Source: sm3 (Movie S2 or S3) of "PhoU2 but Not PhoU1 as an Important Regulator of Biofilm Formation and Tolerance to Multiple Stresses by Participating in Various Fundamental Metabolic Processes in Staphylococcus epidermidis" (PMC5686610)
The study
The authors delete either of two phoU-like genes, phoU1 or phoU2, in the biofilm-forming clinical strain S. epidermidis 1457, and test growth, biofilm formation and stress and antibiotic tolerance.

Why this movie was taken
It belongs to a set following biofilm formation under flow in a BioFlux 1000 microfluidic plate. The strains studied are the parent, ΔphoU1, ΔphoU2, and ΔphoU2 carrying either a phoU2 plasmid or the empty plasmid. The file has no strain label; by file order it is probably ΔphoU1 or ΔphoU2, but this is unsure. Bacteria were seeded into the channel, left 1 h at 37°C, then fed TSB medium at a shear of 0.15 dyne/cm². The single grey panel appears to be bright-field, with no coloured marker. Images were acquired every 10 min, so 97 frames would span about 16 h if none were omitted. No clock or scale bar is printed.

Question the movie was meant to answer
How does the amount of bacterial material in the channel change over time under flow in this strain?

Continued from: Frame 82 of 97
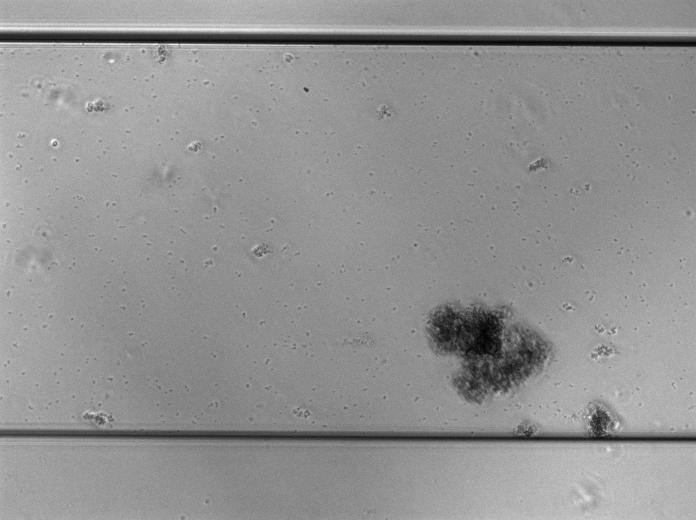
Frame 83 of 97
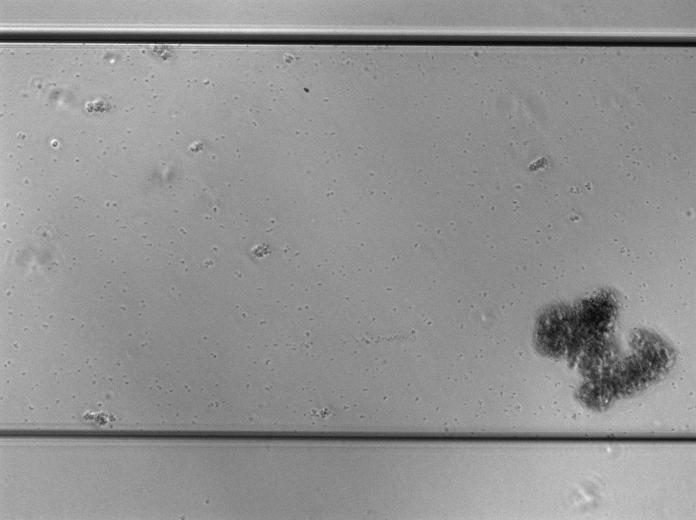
The biofilm's large aggregate is moving through as one cohesive but deformable body. Its two parts keep their order as it slides downstream, while a cleft opens on the mid-channel side and a narrower bridge still joins them. Matrix, probably including PIA, seems to let it yield without breaking. The matching lobes make continued transport likelier than replacement. The floor it vacated holds only scattered cocci, so it was weakly anchored and left little behind.

Small clusters in its path are no longer separate and may have been swept up, detached or hidden beneath it. Both lower-wall clumps have also gone, including the smaller one I said was holding. The aggregate may have struck them, although a mid-channel cluster far from it was lost too, so a flow fluctuation could also contribute.

Upstream, the faint patch of cells extends downstream and a small cluster near the lower wall slides that way, while other small clusters and most cocci hold. Retained biomass now rests largely on one mobile aggregate.

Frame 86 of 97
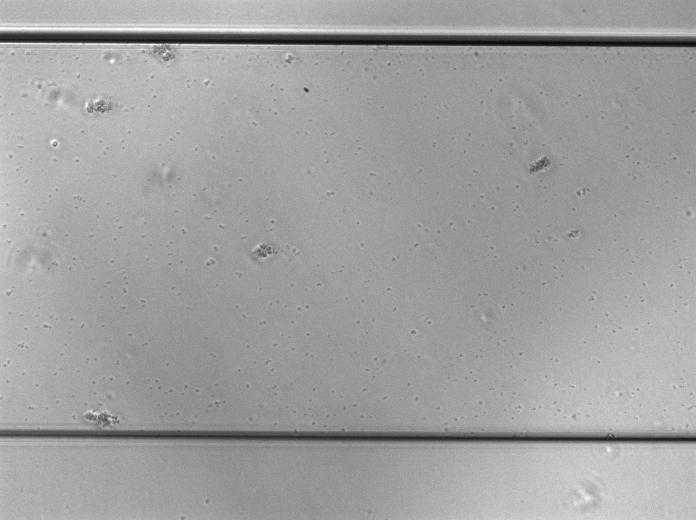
The biofilm exports its last large aggregate, so near 14 h the channel falls back to scattered cocci and a few small colonies. The aggregate leaves view by frame 84, probably carried downstream as the matrix kept its cells together while its weak hold on the floor failed. The site it covered shows only dispersed cocci, so the small clusters in its path were removed rather than hidden, and low-lying single cells either survived its passage or resettled. The patch of cells upstream disperses in the same step.

Smaller losses follow separately: the sliding cluster near the lower wall goes by frame 85 and an upstream cluster near the upper wall by frame 86, which fits individual anchors failing better than one surge. Five or so small colonies hold, some perhaps slightly denser, consistent with slow growth in place. Scattered cocci do not clearly increase. Retained biomass has therefore collapsed without telling us growth stopped, since the exported cells are uncounted.

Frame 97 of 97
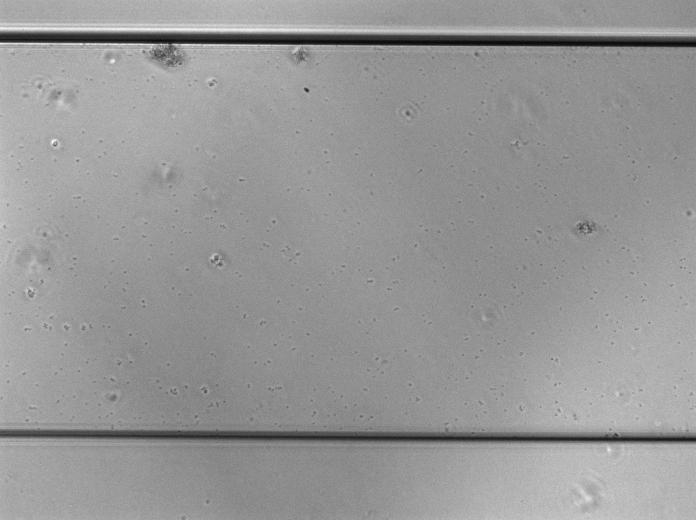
The surviving colonies are growing in place, but the biofilm still loses them about as fast as they build. Over nearly 2 h a clump on the upper wall, a smaller one beyond it and a small mid-channel colony enlarge, their visible area doubling in roughly 1 to 2.5 h, as expected if dividing cocci keep their daughters, probably through PIA. Growth therefore continues late, and slow division alone cannot explain the sparse biofilm.

Losses are staggered, favouring individual anchor failure or collision over one surge. A downstream colony goes by frame 88, the lower-wall clump by frame 91 after enlarging, and the largest mid-channel colony by frame 92. An upstream colony grows gradually, gains a lobe abruptly by frame 93, probably by capture, then is gone by frame 94; the extra drag may have released it. At frame 94 a dark clump also stops downstream beside a resident colony, and by frame 95 it has moved on; it may be that released colony, and it or the flow may have taken a small neighbour that leaves in the same step.

At about 16 h, scattered cocci and a few colonies leave most of the floor bare. About 60% of the isolated cocci sit where a coccus already sat in the first half hour. They kept a firm hold for over 15 h without building a colony, so they were dormant or dead, or lost every daughter. Poor multiplication on the floor and weak anchorage of colonies together are a likely cause of the sparse cover, but a mutant defect needs comparison with the parent strain.

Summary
Biofilm in this channel is a balance of attachment, growth, cohesion, import and shear-driven loss. *S. epidermidis* cocci begin scattered across the floor (frame 1), and most stay in place as single cells. From about 3 to 6 h a minority build microcolonies that enlarge in place, doubling in visible area roughly every 1 to 3 h, as expected if daughters are retained, probably by PIA or other matrix. About eight colonies leave together at 5.5 h (frame 34). From about 6 h, colonies also slide downstream, split, fuse and catch drifting clumps. Many are lost near 11 h (frame 68), and the upper-wall masses shift downstream together near 12 h (frame 72). Thick aggregates persist mainly along the walls to about 13 h (frame 79), stretching and slipping as cohesive bodies. The long-held upper-wall mass is gone by 13.5 h (frame 82), and the last large aggregate leaves by about 14 h (frame 84). A few colonies then grow while others vanish, leaving scattered cocci and small clumps at 16 h (frame 97). Aggregated cells seem to hold one another better than they hold the surface, while flat single cells stay attached but seldom build.

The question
Bacterial material rises and falls repeatedly, without forming a lasting layer. Dark cover of the field is about 0.1% at the start, 2% by 8 h (frame 49), 1.2% after losses (frame 51), 4 to 5% in wall-associated masses from 12 to 13 h, and peaks near 7% at 13.3 h (frame 81) when a large aggregate drifts in. It falls to 0.5% by frame 84 and stays there. Isolated cocci hold near 800 until about 6 h, then fall to about 440. The first two movies of the set, filmed at the same scale, both reach over 70% cover by 8 h before most of it is shed by 10 to 11.5 h, so this channel is far poorer. It also starts about three times sparser, which could contribute. The same group later reported slower growth and less biofilm in *S. epidermidis* Δ*phoU2* but no change in Δ*phoU1* (PMC7326077). A Δ*phoU2* identity would fit, but the files are unlabelled, so a *phoU* effect cannot be concluded from this movie. One field misses exported cells and mixes local growth with import, and bright-field does not measure thickness or viability.

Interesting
1. Aggregates slide, stretch and fuse while staying coherent (frames 69 to 83). Cell–cell matrix may be working while surface anchorage of raised colonies is weak. I am fairly confident of the behaviour, but not of the molecules. Stain PIA and extracellular DNA, apply dispersin B or DNase, measure AtlE, and compare with the parent under stepped shear.

2. Most scattered cocci form no colony over 16 h, although neighbours do. About 60% of the isolated cocci at the end sit where one sat in the first half hour (5% expected by chance), so many are probably founders that stayed for over 15 h rather than replacements. They could be dormant, dead, or dividing and losing daughters. In the companion movies founders become small clusters within about 3 h. I am confident of the persistence, but unsure of its cause. Use viability stain and a growth reporter, with single-cell tracking at one-minute intervals.

3. Many colonies leave within one interval (frames 34, 68, 72, 82) while most low-lying cocci stay. A flow surge or collision is likelier than active dispersal, though in other work *agr*-controlled phenol-soluble modulins promote detachment (PMC4244807). My confidence is moderate. Log pressure, track beads, image faster, and test an *agr* reporter and *psm* mutants.

